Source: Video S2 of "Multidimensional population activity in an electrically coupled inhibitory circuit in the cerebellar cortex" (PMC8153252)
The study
The authors use random-access 3D two-photon microscopy to record calcium signals from many cerebellar Golgi cells at once (inhibitory interneurons of the granule cell layer) in awake, head-fixed mice free to run on a wheel and whisk, and ask how activity is organised across the local population and how it relates to behaviour.

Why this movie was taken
It is an example of the raw recordings, from right Crus I of an adult GlyT2-Cre mouse given a Cre-dependent AAV so that Golgi cells express GCaMP6f (shown in grey; brighter when calcium rises). The upper panel is a montage of 72 simultaneously imaged small patches, each 20 x 26 µm and placed on a Golgi cell soma. Patches lie at different depths, so neighbours in the montage need not be neighbours in tissue. The lower panel is the locomotion trace (white), with a moving red bar marking the current time. There was no real-time movement correction; frames were registered afterwards. Acquisition was at 18 Hz; the caption says 90 s of playback at 10x. No clock or scale bar is visible.

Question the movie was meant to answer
How does calcium fluorescence in individual Golgi cell somata vary over time and across patches, and does it bear any relation to locomotion?

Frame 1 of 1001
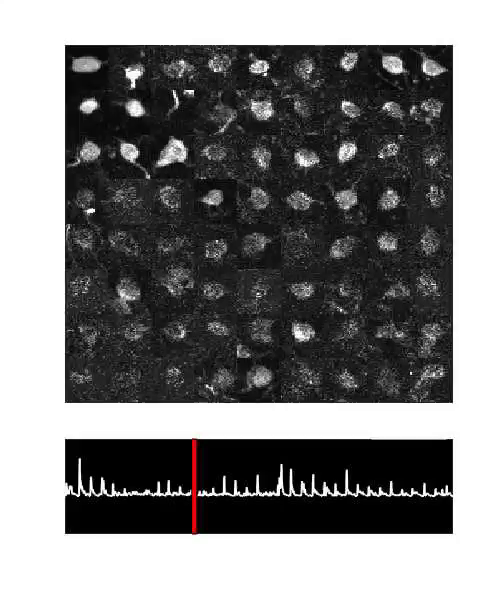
Golgi cells, the main inhibitory interneurons of the cerebellar granule cell layer, are caught here at an unknown point of their activity: many somata, including a large triangular one, already shine strongly, but one frame cannot show whether their calcium is rising, falling or at rest. The locomotion cursor lies in a low stretch, so no large wheel movement is under way. From other work, Golgi cells receive excitation directly from mossy fibres and, through granule cell parallel fibres, as feedback. They inhibit granule cells with GABA, setting how readily these pass signals on; many Golgi cells also contain glycine, but granule cells carry only GABA-A receptors (PMC9846633). Gap junctions couple neighbouring Golgi cells (PMC4893164) and can help them act together. Differing inputs could pull them apart; whether Golgi cells also inhibit one another chemically has been debated (PMC4876488).

GCaMP6f reports somatic calcium, which rises as spikes open voltage-gated calcium channels; it follows changes in firing over hundreds of milliseconds rather than spike by spike. The recording asks whether these somata brighten together, separately or in opposition, and whether that follows running.

The somata already differ widely: several are bright and evenly filled, some with a neurite leaving the cell body, whereas many are faint and grainy. Sensor expression, depth and resting calcium could all contribute, so each cell must be judged against its own baseline. A few cells may be Lugaro cells, which also use GlyT2 (PMC11780355). A change confined to one soma could also be uncorrected tissue movement.

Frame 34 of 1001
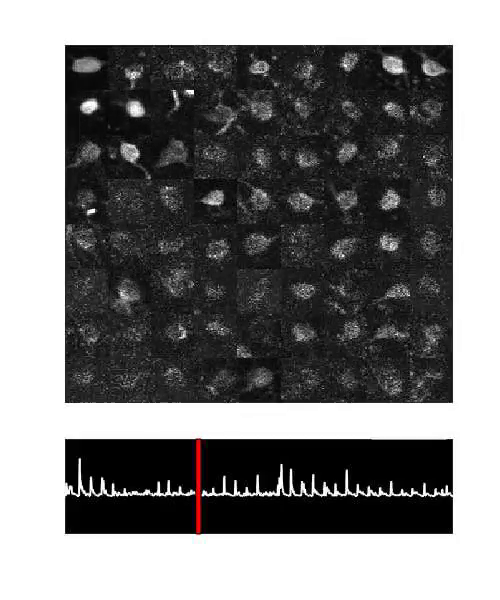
Many Golgi cells fall from a raised calcium level, briefly raise it again together, then settle below where they started. The large triangular soma loses almost half its brightness by frame 11, so frame 1 caught the end of an earlier active period. Most somata, and some neurites beside them, then brighten around frames 12 to 17 and fade by frame 34. Shared mossy fibre or parallel fibre excitation probably drove the rise, with gap junctions possibly helping to align the cells. As that drive wanes, firing slows and calcium is pumped out and buffered.

The cells do not act identically. The triangular one recovers strongly, peaks near frame 15 and then dims to well under half its starting level. Several well-filled somata rise only slightly and hold nearly steady, which suggests differing inputs or sensor levels on top of the shared signal. Brain movement could bring some neurites into focus, but dimming of somata that keep their outlines favours a real calcium fall.

The locomotion cursor crosses no large peak, so this event needs no obvious running bout; whisking or arousal, not shown, could contribute.

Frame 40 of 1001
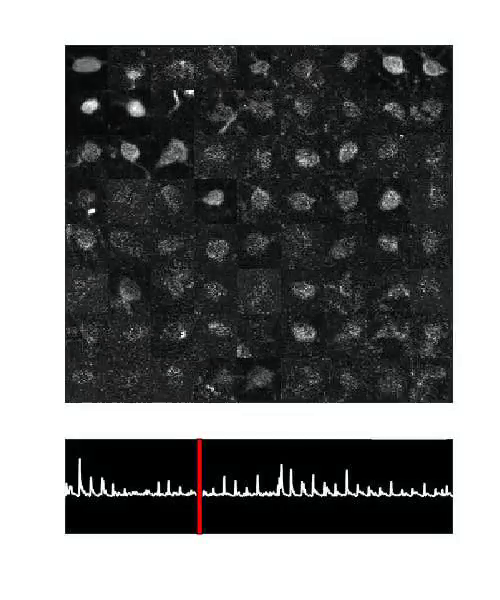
Golgi cells go through a second shared calcium rise soon after the first, so the population seems to be activated in repeated bouts. Most somata brighten abruptly by frame 37, and the large triangular cell, dim at frame 34, doubles in brightness. A renewed burst of mossy fibre or parallel fibre input probably raised firing, with gap junctions possibly helping to align it.

Participation is uneven at the onset: the triangular cell and several others gain strongly, while the well-filled somata gain little and the soma with a trailing neurite gains nothing. Weaker drive or a high resting level of sensor could explain the difference.

The end of the bout is harder to read as biology. After frame 37 nearly every soma loses brightness within a few frames, including the cells that had held steady and the soma with the trailing neurite, whereas the triangular cell stays bright through frame 39 and then collapses. Calcium clearance after the previous bout took more than ten frames, so such a fast, uniform fall probably includes a change of focus or a break in the recording.

Again the cursor sits in a low stretch of locomotion, so large wheel movements are not needed for shared activity.

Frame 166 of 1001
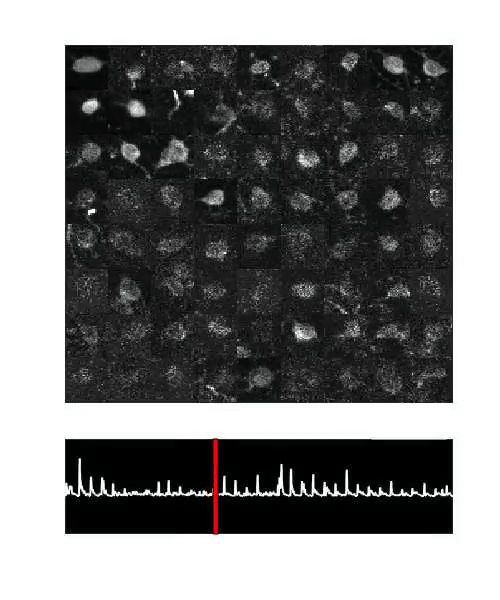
Golgi cells begin this stretch with a strong shared calcium surge, then quieten for a long period before a smaller, more selective rise. By frames 45 to 49 nearly all somata brighten and the large triangular one becomes intensely bright; the signal is already past its peak at frame 61 and low by frames 103 to 124. Mossy fibre or parallel fibre excitation probably drove the surge, and the decline over tens of frames fits firing tapering while calcium is pumped out and buffered.

Individual cells weight the common drive differently. From about frame 129 the bright soma near the bottom of the montage and another well-defined one rise strongly, peaking near frames 133 and 151, whereas the triangular cell that led the surge stays modest and only gains a little by frame 166. Differing synaptic input could explain this change of leader.

Between frames 123 and 127 the well-filled somata lose brightness abruptly and together with a small shift in outlines, so that step is probably tissue movement or a break in the recording. Gaps between registered patches also open near frame 61 and stay open at frame 103, so movement contributes to the faint cells.

The surge comes in a low stretch of locomotion. The later rise accompanies only a tiny bump, leaving whisking or arousal as possible drivers.

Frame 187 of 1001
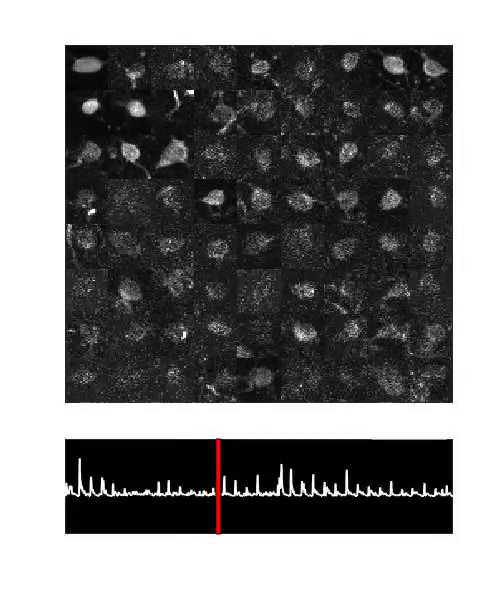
Golgi cells come down gradually from the previous shared rise, with no new population-wide surge. The large triangular cell stays strongly bright until about frame 173, then fades by frame 187. Two other bright somata, one of them near the bottom of the montage, dim over the same stretch. Their firing has probably slowed as excitatory input waned, letting calcium pumps and buffers lower somatic calcium.

The fall is uneven. One soma brightens modestly around frames 173 to 177 before fading, while several well-filled cells hold nearly steady. Those steady cells may have little change in firing, or high sensor expression that hides small changes.

A neurite beside one soma appears at frame 169, fades by frame 177 and returns by frame 183 with little change in that soma, so slight tissue movement is more likely than dendritic activation.

The locomotion cursor remains in a low stretch just before a peak, so the decline does not follow an obvious bout of running.

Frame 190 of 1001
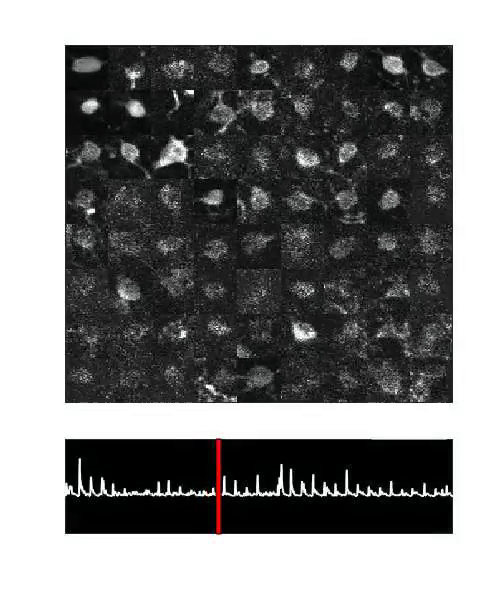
The Golgi cell population switches abruptly back to high calcium, ending the slow decline. The large triangular soma brightens within a single frame, by frame 188, and stays bright at frame 190. A soma near the bottom of the montage that had also been fading does the same, and most other patches brighten with them. A burst of spikes, probably driven by renewed mossy fibre or parallel fibre excitation, could open calcium channels quickly, whereas the earlier fall depended on slower clearance.

Recruitment is broad but steeply graded: the triangular soma gains more than half its brightness and the faint cells typically about a fifth, while the teardrop-shaped soma and a few other well-filled cells hold nearly steady. Input strength, inhibition or sensor level may decide how far each cell rises.

Some neurites and patch edges shift at the same moment, and the tissue between somata brightens a little too. Focus changes or nearby neurites could explain small differences, but less easily the strong brightening of the triangular soma, whose outline is preserved.

The locomotion cursor sits before a moderate peak. The rise might accompany movement onset, but one coincidence cannot establish that.

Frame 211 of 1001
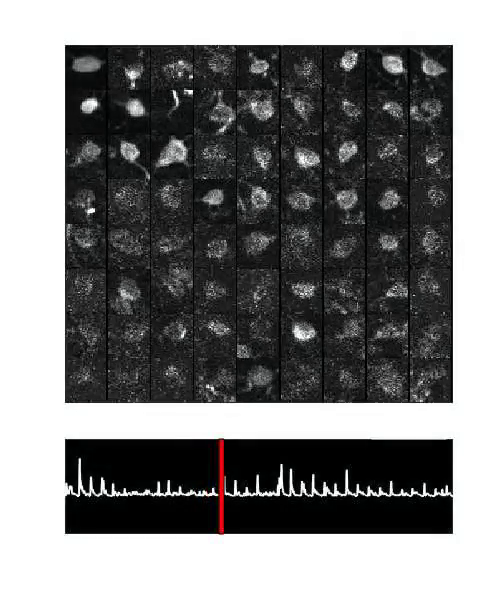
Golgi cells now reach the peak of this surge and begin to come down, but at different rates. The large triangular soma is brightest near frames 191 to 197, where the display is at its limit, then fades until about frame 207 and recovers a little by frame 211. Its burst of firing has probably ended, leaving pumps and buffers to clear calcium.

Some somata follow rather than lead. The soma with the trailing neurite and one compact bright cell keep rising after the triangular cell has peaked, and the soma near the bottom of the montage comes down more slowly than the triangular one. Longer-lasting excitation, delayed input or slower clearance could sustain them. The small recovery near frame 209 is shared by most cells, so a weak second volley probably reached them.

Patch edges show that the tissue shifted, so changes in faint cells are less certain than the triangular cell's fall within a preserved outline.

The cursor only reaches the foot of the moderate locomotion peak, so this rise preceded that peak, weakening the suggestion that it accompanied movement onset.

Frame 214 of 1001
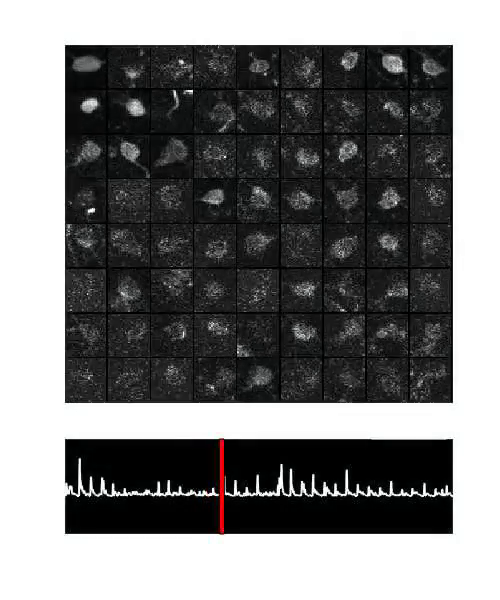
The Golgi cell signal drops in almost every patch at once, ending the raised state of frame 211, but the drop is probably not a physiological one. Between frames 211 and 212 the triangular soma loses more than half its brightness, and the soma near the bottom of the montage and most faint cells fall with it. The cells that had hardly moved before fall too: the soma with the trailing neurite loses about a quarter, and the teardrop-shaped and compact bright ones about a tenth to a sixth. A withdrawal of shared excitation would leave GCaMP6f and calcium to decay over many frames, as the same cells did earlier, and would not touch all cells in one step.

Similar falls, shared by the steady cells, came near frames 41 and 127, about 86 frames apart each time. A regular break between recording segments is therefore the likeliest cause, with firing having changed in the unrecorded interval. Outlines do not shift sideways, so lateral movement does not explain it, although a change in focus could add to it.

The cursor barely advances and hides the foot of the locomotion peak, so the link to running is unresolved.

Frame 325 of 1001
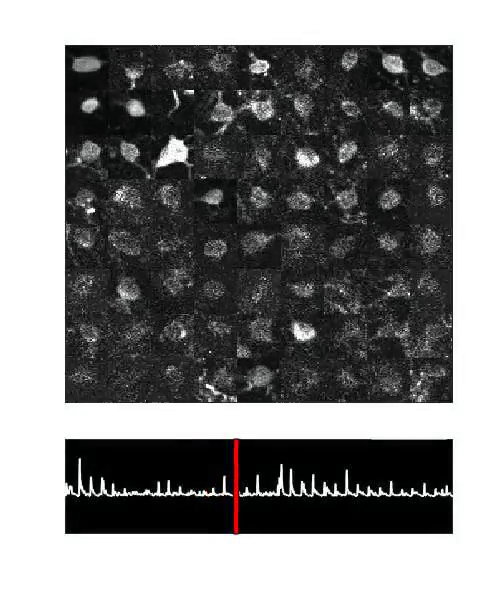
Golgi cells stay mostly in the low-calcium state through frame 307, after a small shared bump near frame 219, and then surge strongly by frame 325. During the quiet stretch the triangular soma alone clearly recovers, brightening gradually until about frame 290 and dimming again by frame 307; many cells also dip slightly in one step near frame 299, 86 frames after the last such step. From frame 323 the triangular soma becomes the brightest, joined by the bright one near the bottom of the montage, another well-defined soma and most formerly faint ones. A strong volley of mossy fibre or parallel fibre excitation probably drove this rise.

Recruitment is broad but uneven. The compact bright somata and the teardrop-shaped one gain only slightly, and the soma with the trailing neurite is slow to join, perhaps from weaker or later drive. Closed patch gaps and newly visible neurites indicate tissue movement, but the triangular soma keeps its outline.

The cursor now covers a moderate locomotion peak, so this surge coincides with wheel movement. The previous similar peak, around frame 237, brought no measurable brightening, so locomotion may accompany recruitment without reliably determining it.

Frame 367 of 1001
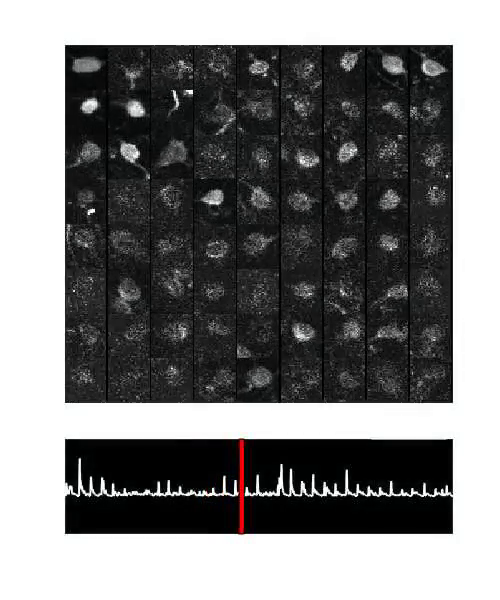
The Golgi cell population reaches a second, broader peak and then comes down at very different rates. The triangular soma stays strongly bright until about frame 345 and then fades fast, dim by frames 360 to 367. The bright soma near the bottom of the montage holds until about frame 347 and declines more slowly. The soma with the trailing neurite, the teardrop-shaped one and the two compact bright ones, weak at frame 325, climb to a peak near frame 345, together with many faint somata, and then lose only part of that gain.

At frame 345 nearly all cells are raised at once, so frame 325 was not the broadest recruitment, and the groups differ in timing rather than acting in opposition. Shared excitation probably reached the slower cells later or for longer; they may also clear calcium more slowly or hold more sensor, which would prolong the signal. Their rise begins before patch gaps reappear near frame 357, so movement alone explains it poorly.

The triangular cell falls to about a third of its excess in some eleven frames. At 18 Hz that is about 0.6 s, which GCaMP6f could follow, so clearance could account for much of this decline.

The cursor has left the locomotion peak for a low stretch, so the raised state outlasts the peak.

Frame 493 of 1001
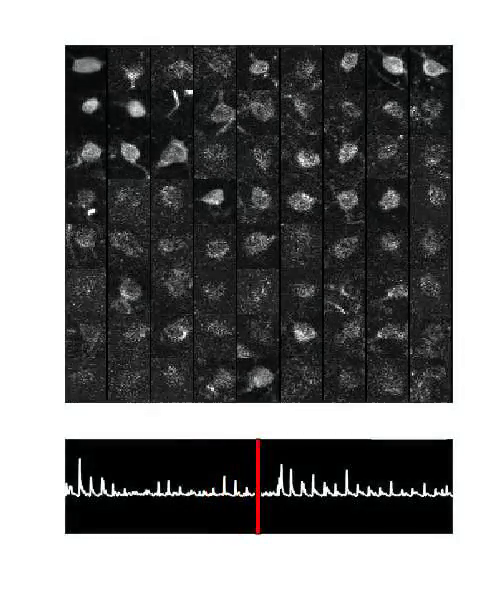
Golgi cells pass through several modest calcium swings without a full surge. The triangular soma, dim until frame 383, doubles by frame 387 as the soma near the bottom of the montage brightens more modestly; both fall by frame 430, the triangular one after a weaker rise near frame 409. A broader rise follows near frames 451 to 457 and another at 487 to 493, when most cells gain a little. Mossy fibre or parallel fibre excitation waxing and waning probably drives these rises, with each cell weighting it differently.

Two falls are less biological. The compact and teardrop-shaped somata lose about a sixth of their brightness near frame 385, just as the triangular one rises, and nearly all cells dip at frame 473. These steps lie about 86 frames apart, continuing the earlier rhythm of abrupt falls, so breaks between recording segments are likelier than inhibition or lost drive. The lower level of the soma with the trailing neurite, the teardrop-shaped one and the compact ones by frame 493 is therefore only partly a loss of calcium.

The cursor now covers a moderate locomotion peak, and calcium has risen in many cells since frame 473. However, the triangular cell's stronger rise near frame 387 came in a low stretch, so wheel movement alone does not account for its activity.

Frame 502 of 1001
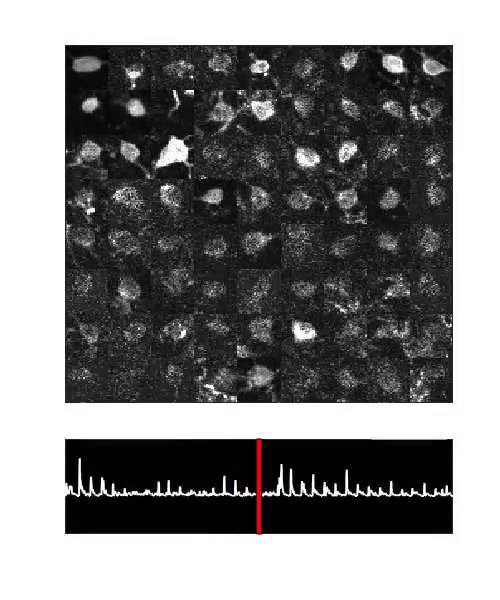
Golgi cells surge abruptly and broadly. The triangular soma dims slightly until frame 497, doubles by frame 499 and is at the limit of the display by frame 501. The bright soma near the bottom of the montage, two well-defined somata and most formerly faint ones rise with it, so nearly the whole population takes part. Strong shared mossy fibre or parallel fibre excitation probably drove this burst of firing and calcium entry.

The soma with the trailing neurite, the teardrop-shaped one and the compact bright ones do not jump at frame 499 but begin to climb by frames 501 to 503. As at the previous surge, they lag the triangular cell rather than oppose it, perhaps because their input arrives later, their calcium integrates more slowly, or their sensor level makes the same rise look smaller.

Patch gaps close and neurites appear from frame 499, so the brain moved as calcium rose. Focus could alter faint cells, but hardly the triangular soma, whose outline persists. The cursor still covers the locomotion peak noted earlier, so the surge fits movement-linked recruitment, although the hidden trace prevents ordering them exactly. Frame 493 preceded this surge, so its modest calcium was a poor measure of the movement response.

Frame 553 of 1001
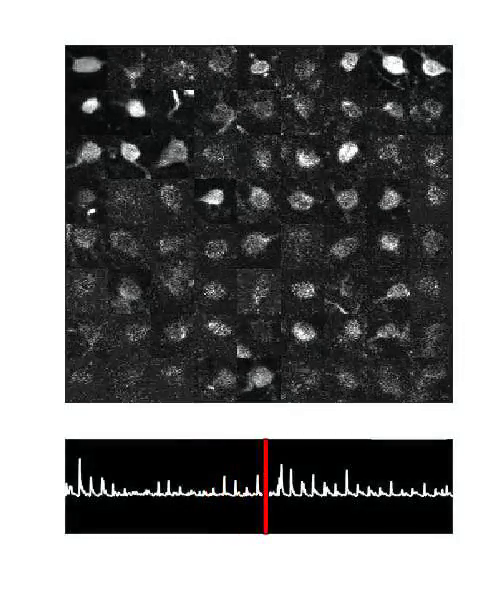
The Golgi cell population stays raised for a long time, with its members coming down in turn. The triangular soma sits at the display limit through about frame 525, weakens only after frame 533 and is dim by frame 553. The soma near the bottom of the montage holds until about frame 545. The soma with the trailing neurite, the teardrop-shaped one and the two compact ones rise steeply by frames 505 to 515 and remain high at frame 553.

Because both groups are high together for some thirty frames, reciprocal silencing fits poorly; delayed recruitment, longer-lasting input or slower clearance in the second group seems likelier. The triangular soma's flat top hides any variation in its calcium, but a plateau of that length is about three times its own decay after the last surge, so its firing probably persisted and then tapered.

The brain remained displaced throughout, since patch gaps stay closed from frame 499, so sustained activity and sustained movement go together here. The uncovered locomotion peak lies close to the surge's onset, and the wheel trace then stays low; the calcium rise therefore outlasts the visible wheel movement, as it did after frame 325.

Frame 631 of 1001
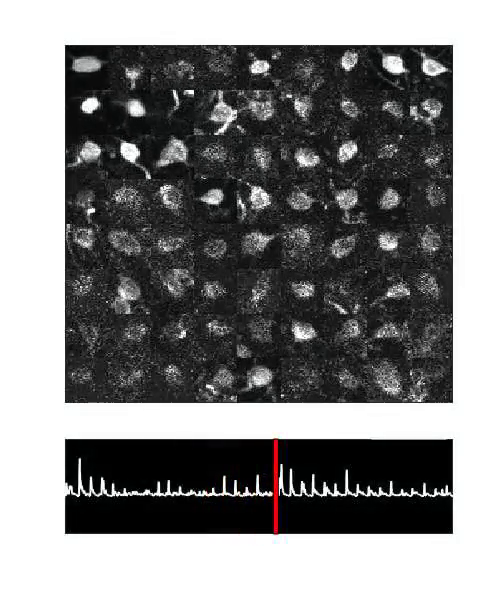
The Golgi cell population drops, stays quiet, and then reactivates in two waves. The triangular soma rebounds briefly near frame 557, but at frame 559 nearly all cells fall together in one step; this comes 86 frames after the step at 473, so it probably marks another break between recording segments. The population then stays low through frame 591. The triangular soma jumps at frame 593, peaks near frames 595 to 599 and is dim by 617; it and most other cells rise again near frame 625. Renewed mossy fibre or parallel fibre excitation probably drives both waves.

The cells join both waves together, not in opposing groups: by frame 631 the soma with the trailing neurite, the teardrop-shaped one and the compact ones are all brighter than before the first wave, and several hold their gain while the triangular cell dips. Unfamiliar structures enter patches at frames 593 and 631, so movement may exaggerate the rise in faint cells.

The first wave comes in a low locomotion stretch; the second meets the foot of a tall peak, fitting recruitment around movement onset.

The cursor crosses only about 3% of the trace in 78 frames, so the movie spans only part of it. At 18 Hz per frame the triangular cell's decays last about 0.6 to 0.8 s, plausible for GCaMP6f and calcium clearance, whereas 0.9 s per frame would stretch them to around ten seconds.

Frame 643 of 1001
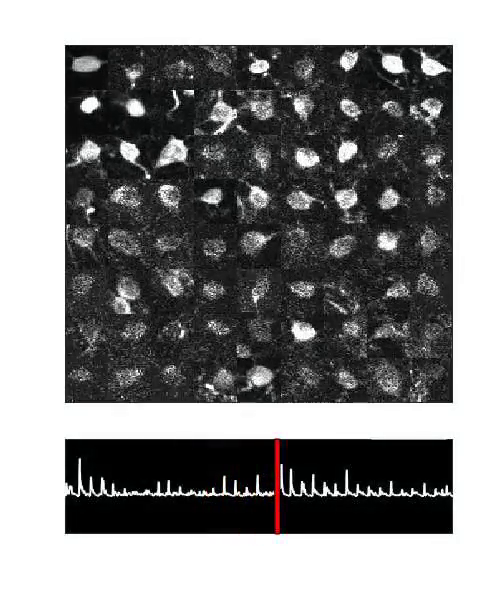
The second wave that was only beginning at frame 631 grows into a strong surge across most of the population. The triangular Golgi cell jumps to intense brightness by frame 633 and stays there through frame 643. The soma near the bottom of the montage and several well-defined ones climb more gradually, becoming clearly brighter around frames 639 to 643, when the population as a whole is near its highest. Strong excitation probably reaches many cells, with the staggered rises reflecting differences in input strength, firing or sensor expression.

The soma with the trailing neurite stays bright with little change, though it is close to the display limit, and the teardrop-shaped one does not join the rise, so drive remains uneven. A few faint somata dim while a second cell body becomes clearer in one patch, so depth movement, not recruitment alone, probably shaped some of the faint-cell brightening reported at frame 631. It cannot easily explain the triangular soma's sustained rise within a stable outline.

The tall locomotion peak is still just ahead of the cursor, so the surge begins before peak movement, although the cursor hides when movement started.

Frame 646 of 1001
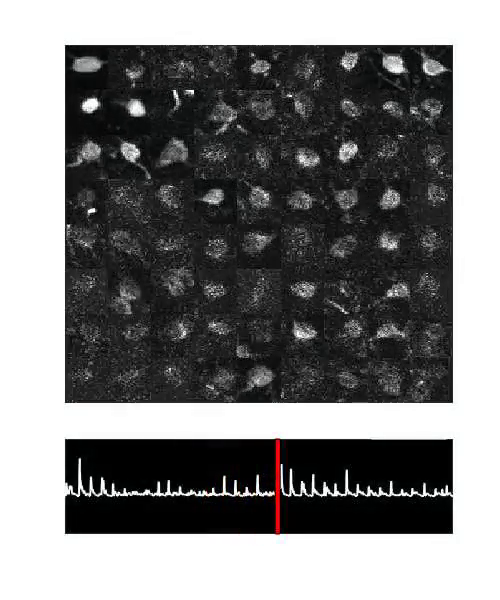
The Golgi cell signal drops across almost every patch between frames 643 and 644 and stays low through frame 646, but the step is probably not a calcium event. The triangular soma loses about half its brightness, and the soma near the bottom of the montage and the faint ones fall with it. Cells that resisted the surge fall as well: the soma with the trailing neurite and the teardrop-shaped one each lose more than a fifth. The compact bright ones lose about a tenth, and because they were at the display limit their true fall was probably larger.

The same cells needed more than ten frames to decay after earlier surges, so clearance cannot empty all of them at once, whatever the true interval between frames. The step also keeps to the rhythm of earlier shared falls, near frames 41, 127, 213, 299, 473 and 559, about 86 frames apart or a multiple of it. Breaks between separately recorded segments are the likeliest cause; the surge then ended in an interval that is not shown. Outlines move by less than a soma's edge, so a focus shift alone explains little.

The tall locomotion peak remains ahead of the cursor. The movie therefore cannot show how this surge would have developed through peak movement.

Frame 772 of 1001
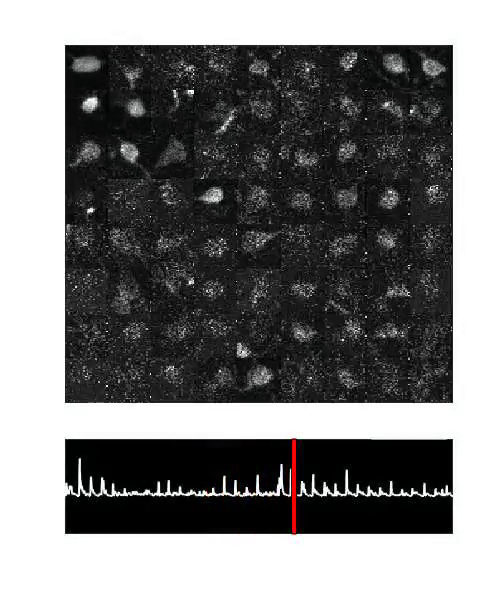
Golgi cells reactivate around two successive wheel-movement peaks, then sink to a low. The triangular soma and most others brighten near frames 679 to 687, as the cursor covers the tall peak, and the triangular cell is dim again by frame 709. A second rise starts near frame 741 and becomes strong at frames 753 to 757, just after the next peak, when the triangular soma is as bright as in the first; by frame 772 it is dim. Movement-related mossy fibre or parallel fibre excitation could drive both rises. However, the surge before the tall peak was larger, so wheel movement does not set the size of the response.

Between them, around frame 731, most cells lose brightness together, including the compact bright ones, and one of these does not recover. From then on the image is also much grainier and many outlines are altered. This lies 86 frames after the step at 645, so it is probably a break in the recording with a change of depth or signal quality, not a loss of drive to the cells that usually resist.

The teardrop-shaped cell stays bright. A small soma at the lower edge of one patch, above a round soma in the bottom row, becomes clearer from the same break and brightens further at the second rise; the change of depth may have brought it into view.

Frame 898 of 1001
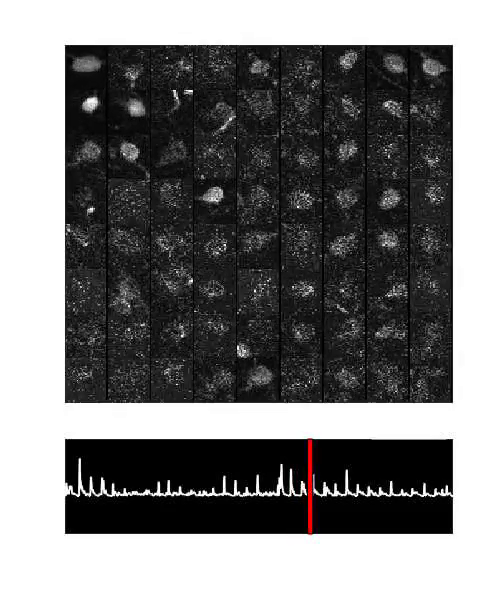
The Golgi cell population stays in its low state through frame 835, fires one broad calcium surge near frame 856 and is back near that low by 877 to 898. The triangular soma, the one near the bottom of the montage and many normally faint cells brighten together, and one faint soma near the bottom cell becomes conspicuous. A volley of mossy fibre or parallel fibre excitation probably reached most cells, with pumps and buffers then clearing the calcium. The soma with the trailing neurite joins in, but the teardrop-shaped cell barely changes.

The surge coincides with the cursor covering only a small wheel-movement peak, so recruitment can accompany movement without scaling with it. Patch gaps close and neurites sharpen at that moment, so brain movement adds to the faint cells' brightening; gaps were also closed during the low at frame 772, so movement alone is insufficient.

The small soma above the bottom one persists whether gaps are open or closed, making the earlier suggestion that movement brought it into view less likely.

